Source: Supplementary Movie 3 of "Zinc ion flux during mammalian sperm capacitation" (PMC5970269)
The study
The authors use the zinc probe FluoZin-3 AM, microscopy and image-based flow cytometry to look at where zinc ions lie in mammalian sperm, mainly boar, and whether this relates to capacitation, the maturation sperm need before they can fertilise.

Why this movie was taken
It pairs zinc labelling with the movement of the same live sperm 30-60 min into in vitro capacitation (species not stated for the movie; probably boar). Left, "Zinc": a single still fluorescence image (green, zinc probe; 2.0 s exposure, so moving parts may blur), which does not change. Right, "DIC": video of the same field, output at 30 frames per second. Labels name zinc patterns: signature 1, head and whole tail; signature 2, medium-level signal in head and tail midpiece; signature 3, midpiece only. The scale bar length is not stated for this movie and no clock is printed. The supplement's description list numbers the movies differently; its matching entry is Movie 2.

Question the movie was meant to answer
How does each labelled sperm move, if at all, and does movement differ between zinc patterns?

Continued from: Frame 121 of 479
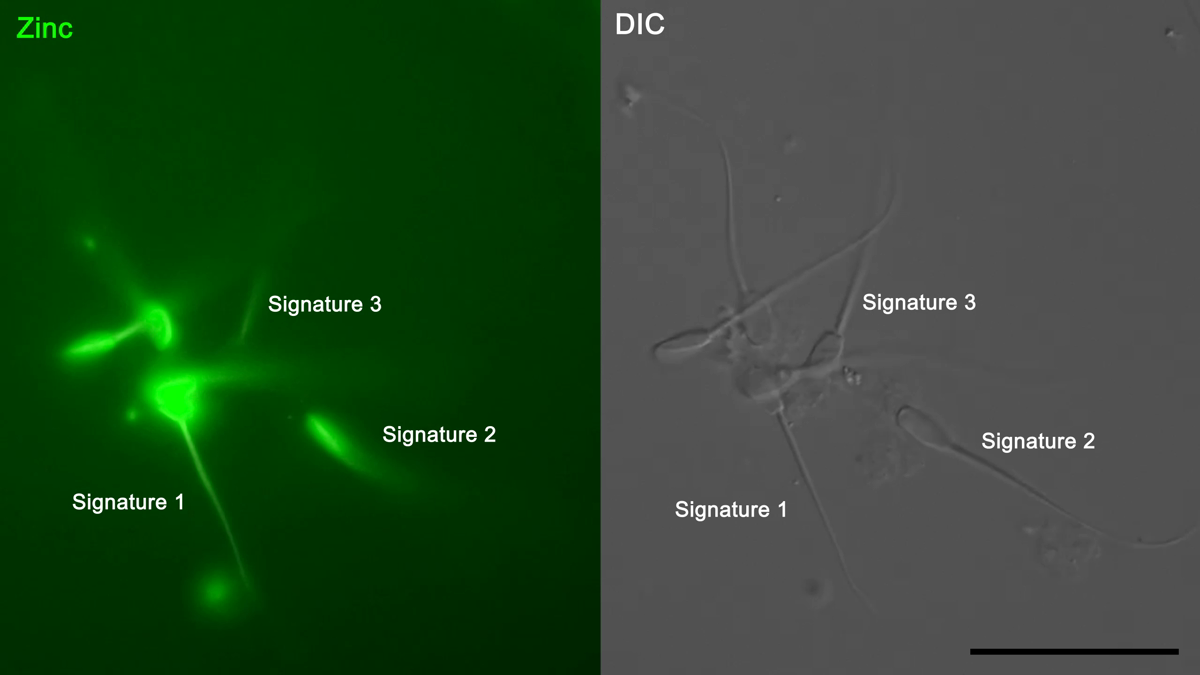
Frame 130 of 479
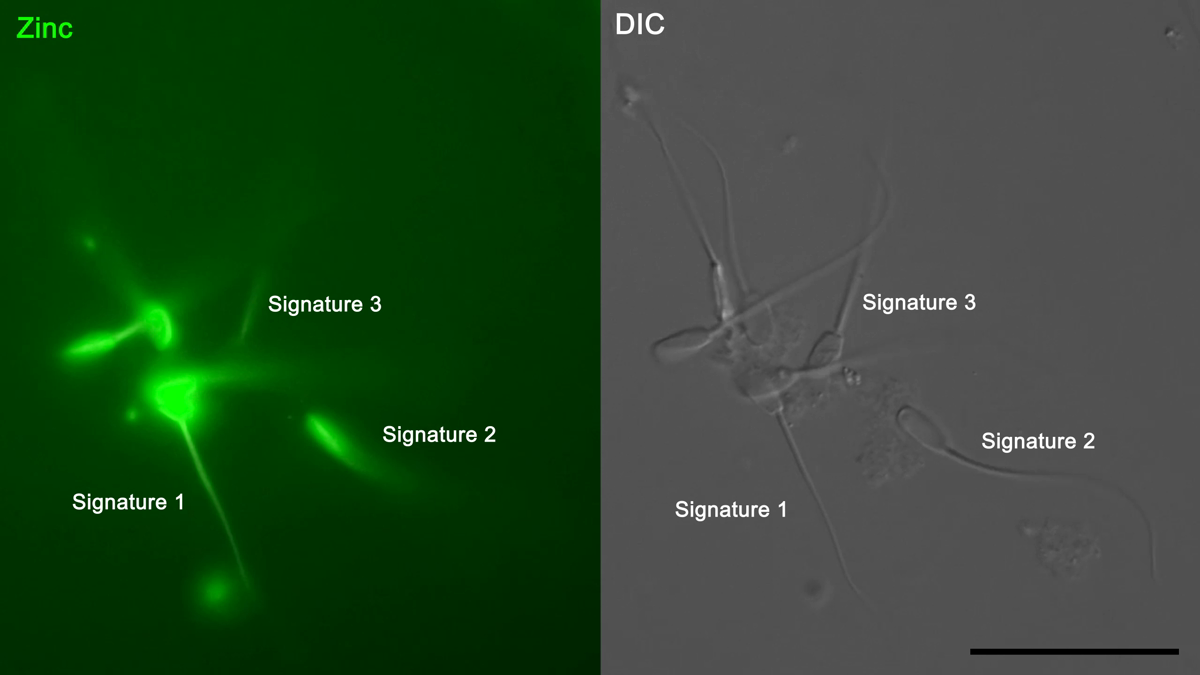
The free swimmer drives head first into the cluster for the third time, as the replay predicts, arriving between frames 127 and 129. Its head reaches the left-hand sperm's neck, beside the base of the upward-pointing tail. In the last frame step it still advances about half a head length while turning more steeply into the group, its trailing flagellum nearly straight. Its own beat probably steers it, though contact may also be pivoting it. This is the same single arrival, so it does not show that visitors come often.

The left-hand sperm is edge-on when its tail curls across signature 3 at frames 127 and 129, and only partly broad at 130, when its near tail has dropped a little. Its head view therefore still follows the position of its near tail, passing through intermediate angles, as a three-dimensional beat would give; the visitor at its neck may add to the turn.

Signature 2 swings from straight to a deep downward curve in one step. The upward-pointing tail sweeps sideways and back, while signature 1 remains nearly straight with a slight bend near frame 124, and signature 3 holds its angle.

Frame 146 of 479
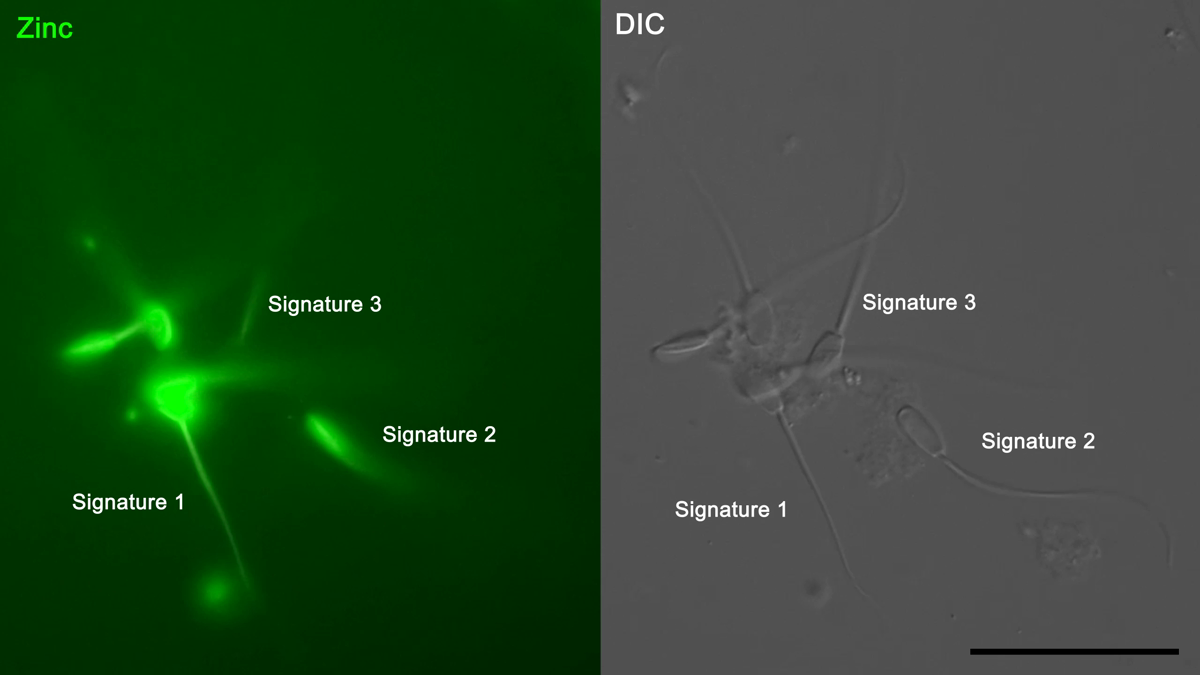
The replayed swimmer escapes again. Its head rolls from edge-on to a broad oval over the left-hand sperm's neck while its flagellum swings round into a strong arc toward signature 3. It then leaves head first past the left-hand head, about 6 frames after the previous note. Dynein-driven bending probably redirected it, perhaps pivoting on contact. It stays at the neck for about four frames, from 130 to 133, so any adhesion was weak or brief. In mouse sperm, such transient attachments allow a cell to leave in a new direction (PMC4354980).

Once it has gone, the left-hand sperm again turns edge-on when its tail curls across signature 3 and broader when its tail bows, so the coupling of roll to bend does not depend on the visitor.

Signature 2 and the upward-pointing tail keep beating in place. Signature 1 bows at frames 132, 135, 137, 141 and 145, fading from focus distally, and is straight again by the end, so weak beating is likely. Signature 3's head stays put and its midpiece is pushed slightly aside only at frames 133-134, as the visitor swings away, before springing back; that is a passive nudge, not a beat.

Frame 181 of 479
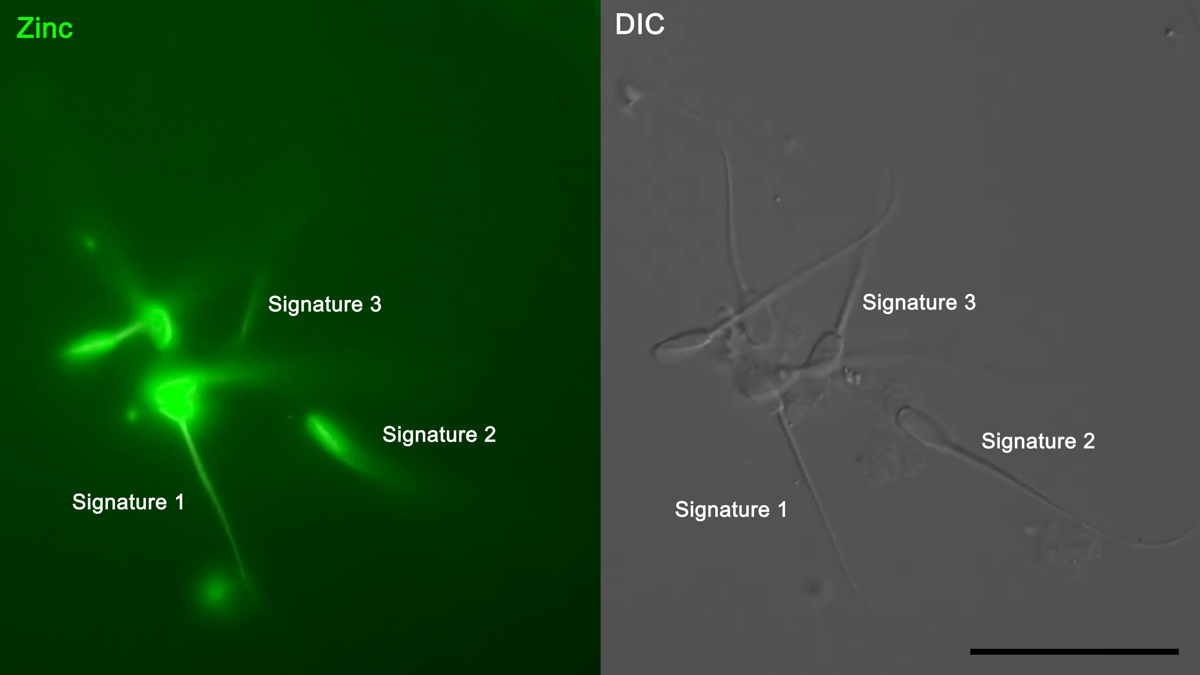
Dynein keeps the tethered flagella beating for another 1.2 s or so of playback. No visitor is seen, so the tethered cells need no contact with one to keep moving. The frames replay those of frames 26-60, so they confirm that stretch rather than extend it.

Signature 2 still bends both ways. At the end the clip restarts, with the midpiece and tail almost straight and the head narrower and swung into line. Within the stretch the front of the head stays put while its base shifts, and the head is narrow when the midpiece lies in line with it and broad when the tail drops more steeply from the neck. This suggests attachment near the apex that lets the cell pivot and roll as its near tail bends.

The left-hand head is broad while its near tail hangs low and edge-on when the tail lifts and curls across signature 3, with intermediate views between, so its own variable three-dimensional beat explains the roll.

The upward-pointing tail leaves focus and returns hooked. Signature 1 bows at frames 153, 155, 159 and 165-169 and straightens between them, which supports weak, intermittent beating. Signature 3's midpiece holds its angle.

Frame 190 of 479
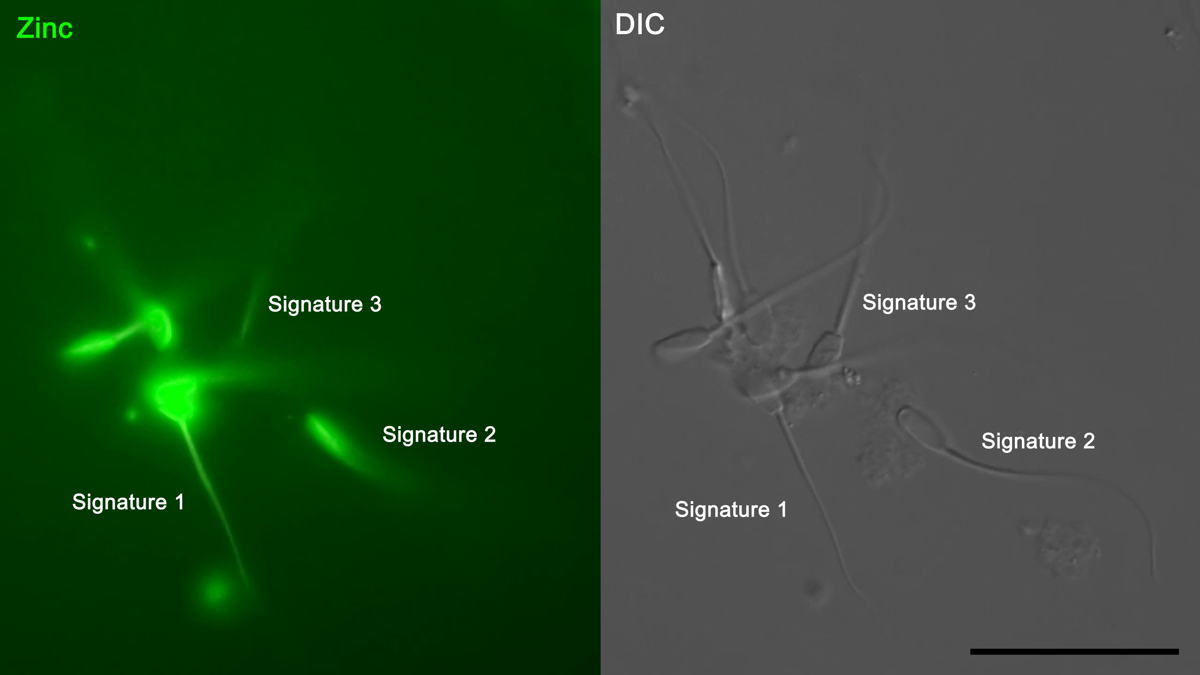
The free swimmer's flagellum drives it head first into the cluster between frames 187 and 189, on the replay's schedule. By frame 190 its narrow head has turned more steeply and lies at the left-hand sperm's neck, beside the base of the upward-pointing tail.

This repeats the arrivals at frames 10, 70 and 130, down to the left-hand head broadening and signature 2 swinging from straight into a deep downward curve. It is one sperm making one pass, and none of the recurring poses is independent evidence.

What the 60 unique frames support so far is brief. Moderate head and midpiece zinc accompanies vigorous tethered beating. Bright head and tail zinc accompanies smaller, intermittent bows in signature 1, which is nearly straight during this arrival. A midpiece-only signal accompanies almost no movement: signature 3's head is fixed and its midpiece keeps its angle apart from the nudge when the visitor leaves.

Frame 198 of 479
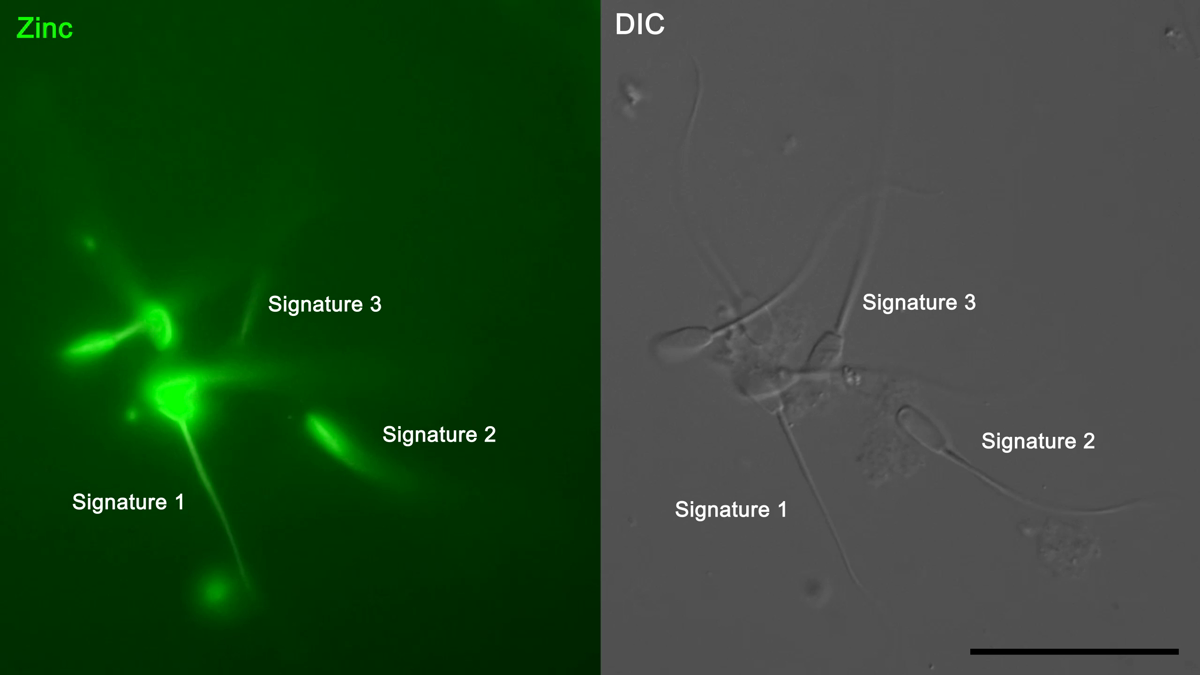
The free swimmer pivots at the cluster and escapes under its own beat. Its head rolls from edge-on to a broad oval at the left-hand sperm's neck and stays there briefly while the flagellum swings into a strong arc toward signature 3. It then leaves past the left-hand head, and by frame 195 only its rear part remains in the field. Dynein bending probably turned it, using a light contact as a hinge. The small push that signature 3's midpiece receives at frames 193-194 fits a close pass, though it does not prove touch.

This repeats the departures after frames 10, 70 and 130, so it adds no new escape and no independent beat.

The swimmer covers at least two head lengths between frames 193 and 195. If these are boar sperm, that exceeds 200 µm per second at 30 frames per second, and its approach was faster still, so the sperm were probably filmed more slowly than they are shown and no beat rate here should be trusted.

Signature 1 bows at frames 192, 195 and 197 and ends nearly straight. Signature 3 makes no movement of its own.

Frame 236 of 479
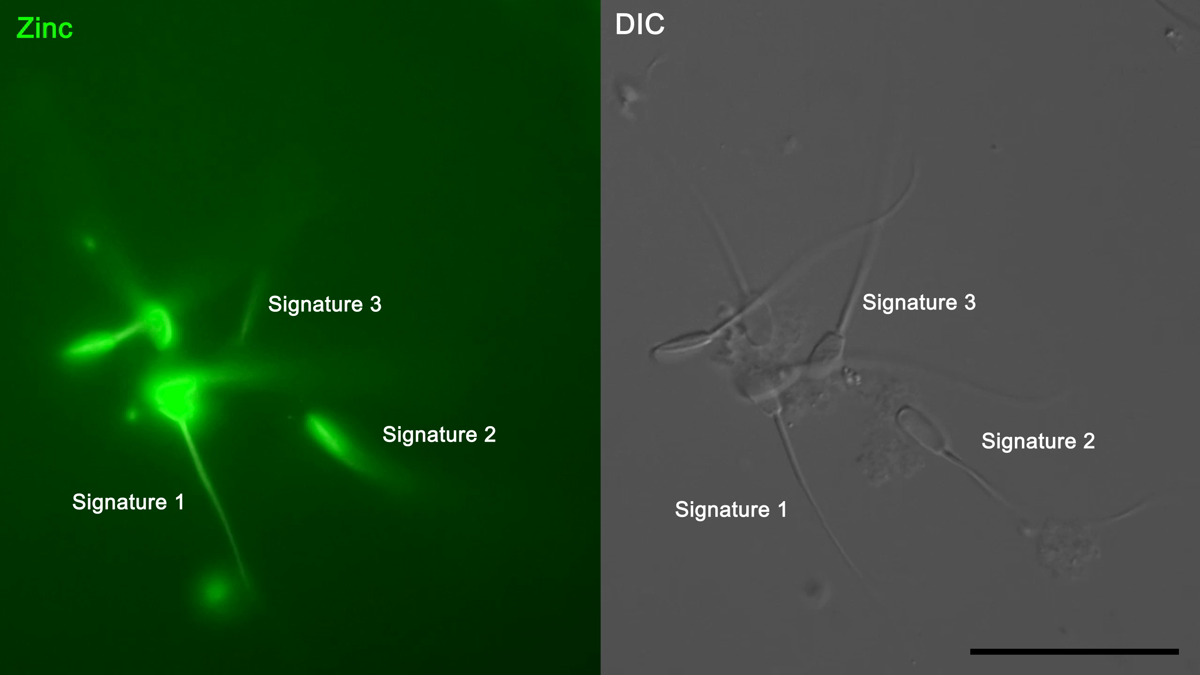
Signature 1's flagellum bows repeatedly while its neck stays close to its place. It is straight at the start, bows at frames 201, 205, 213, 215 and 219 and again through 225-229, and is slightly bowed at 236. At most the near tail swings aside by about a fifth of a head length, and the far part then leaves focus. The sperm opposite keeps its midpiece flat at frames 205, 213 and 219, when signature 1 bows, and lifts it across signature 3's head at 202 and 222, when signature 1 is straight. The bows therefore do not follow that neighbour's stroke, and weak, intermittent dynein activity is the better explanation.

The left-hand sperm is edge-on at frames 223 and 236 as its tail curls across signature 3, and broader when its tail bows, so its roll and bend are still coupled. The upward-pointing tail's middle leaves focus while its far end stays sharp, as an out-of-plane bend would give. Signature 2 still bends both ways.

Signature 3's head and midpiece do not visibly move. No visitor is seen, as the replay predicts.

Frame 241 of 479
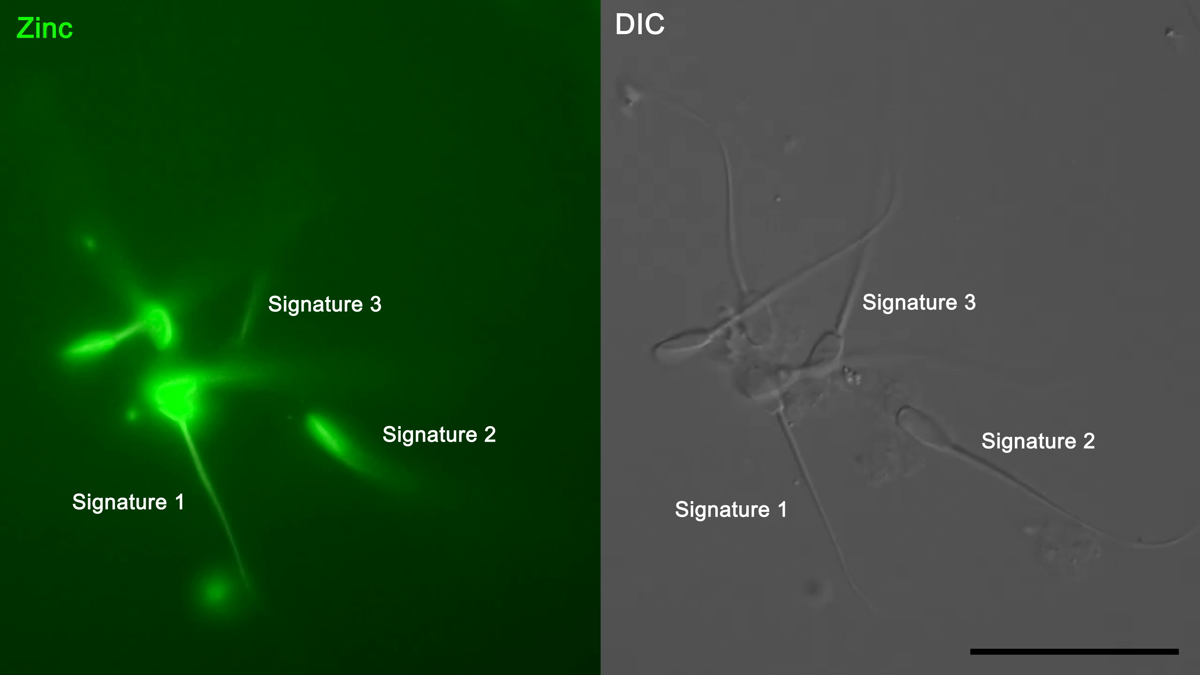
Dynein reverses the tethered flagella at nearly every frame. Signature 2's far end goes up, down, up, down, then stays down, so its beat is close to or beyond what 30 frames per second can follow, and its true rate stays unknown. The left-hand sperm moves more smoothly: its tail curl gives way to a bow as the head broadens, then the tail rises along signature 3 while the head narrows. The sperm opposite signature 1 throws a deep hook back toward signature 2 at frame 237, but a single hook does not establish hyperactivation.

Signature 1's slight bow relaxes, then its far end seems to turn outward at frame 239 before the tail lies straight. This hints at a weak travelling bend, though passive recoil could look similar. Signature 3's midpiece does not visibly move.

The last step, from 240 to 241, is the clip restarting: frame 241 repeats frames 1, 61, 121 and 181. Signature 2's turn-up and signature 1's straightness at frame 241 are therefore not the next moment of these movements.

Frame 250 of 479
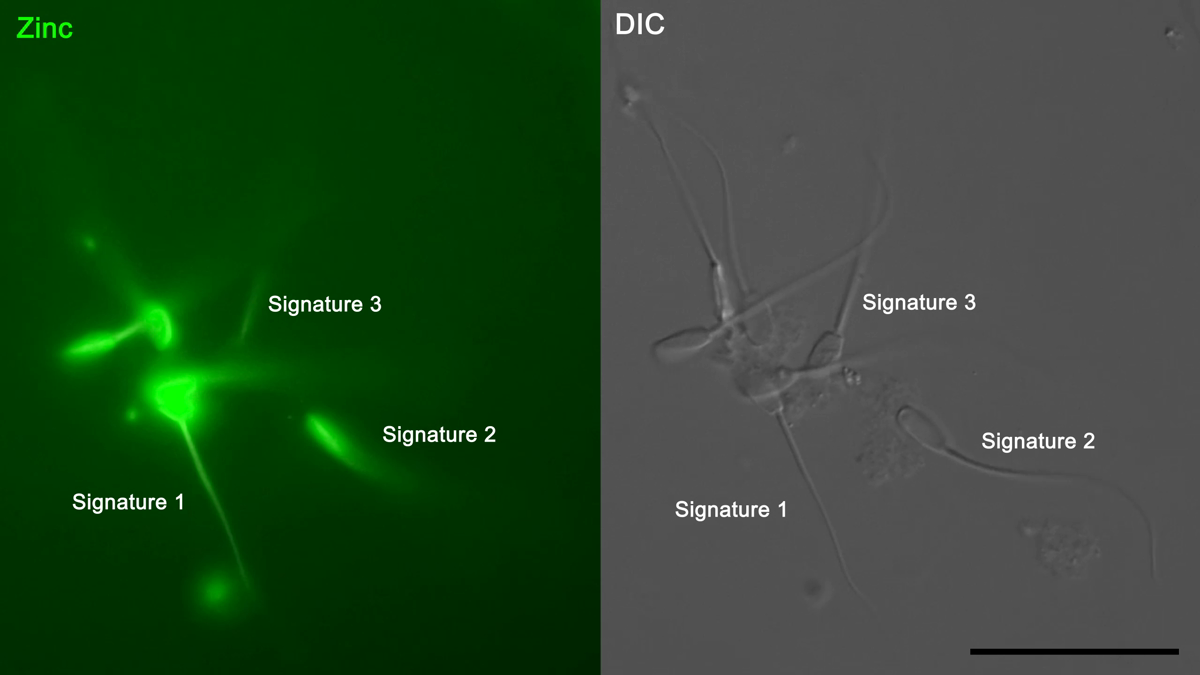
The free swimmer's flagellum brings it head first to the left-hand sperm's neck between frames 247 and 249, when replay predicted it. By frame 250 its edge-on head has swung more steeply into the group, matching frames 70, 130 and 190. This is strong evidence that a pass of about 60 frames is repeating, so it adds no new visitor. Its tail stays nearly straight on approach; in other work, low-amplitude beating like this goes with progressive swimming rather than hyperactivation, though so few frames cannot classify it.

The left-hand sperm was already rolling before the visitor arrived: it is edge-on at frame 243, broad at 244-245 with its tail bowed, then edge-on again at 247 as the tail curls across signature 3. Its own dynein therefore probably powers the roll, without needing a push from the visitor.

Signature 2 still beats vigorously in place. Signature 1 stays nearly straight, and signature 3's midpiece holds its angle, even as the opposite sperm's midpiece lifts across its head.

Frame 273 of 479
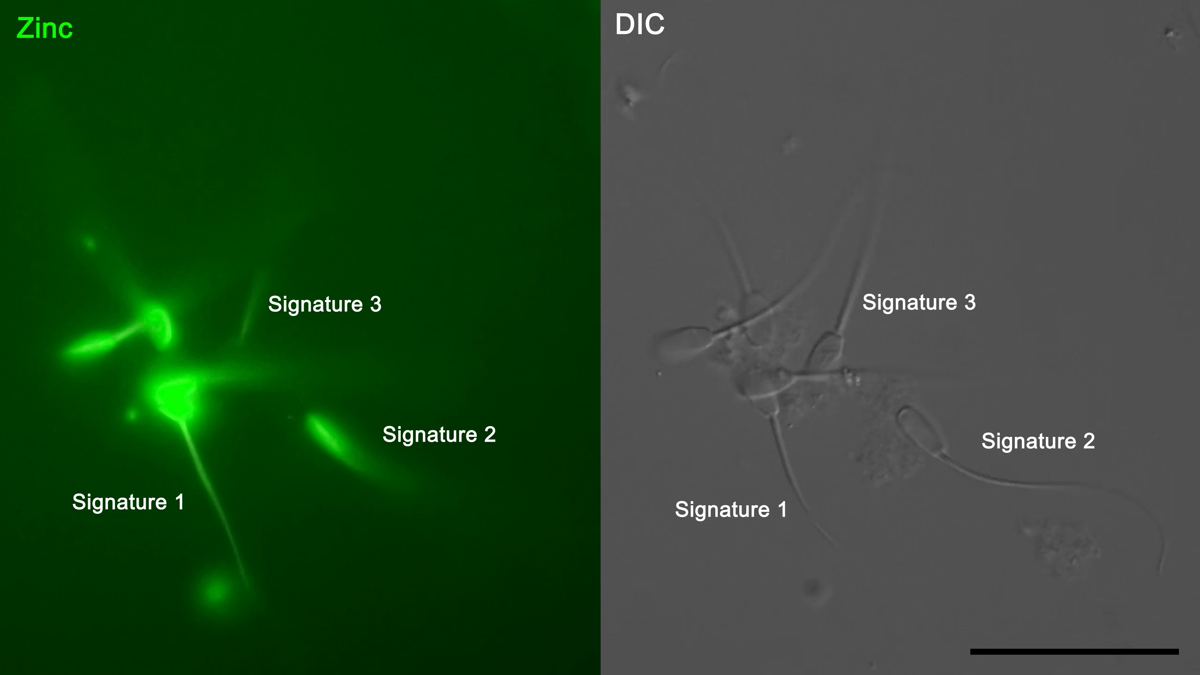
Signature 1's flagellum is probably generating weak bends of its own. It bows at frames 252, 255 and 257 around the visitor's departure, and again at 261, 265 and 273, lying almost straight between them, for example at 258 and 269; its far part leaves focus in the larger bows while the neck stays anchored. The opposite sperm's midpiece lies much the same at 269 and 273, so a tug from that neighbour explains the last bow poorly, although other cells or fluid flow could still bend it. Bright zinc in head and tail does not mean a silent motor here.

Signature 2's head is broad when its tail curves down from the neck (273) and narrower when the midpiece swings into line with it (265, 269), so its roll tracks the bend near the neck. The left-hand sperm likewise broadens from edge-on as its tail curl becomes a bow.

The visitor throws its strong arc and is gone by frame 258, repeating the earlier pass. Signature 3's midpiece holds its angle except for a brief push as the visitor leaves.

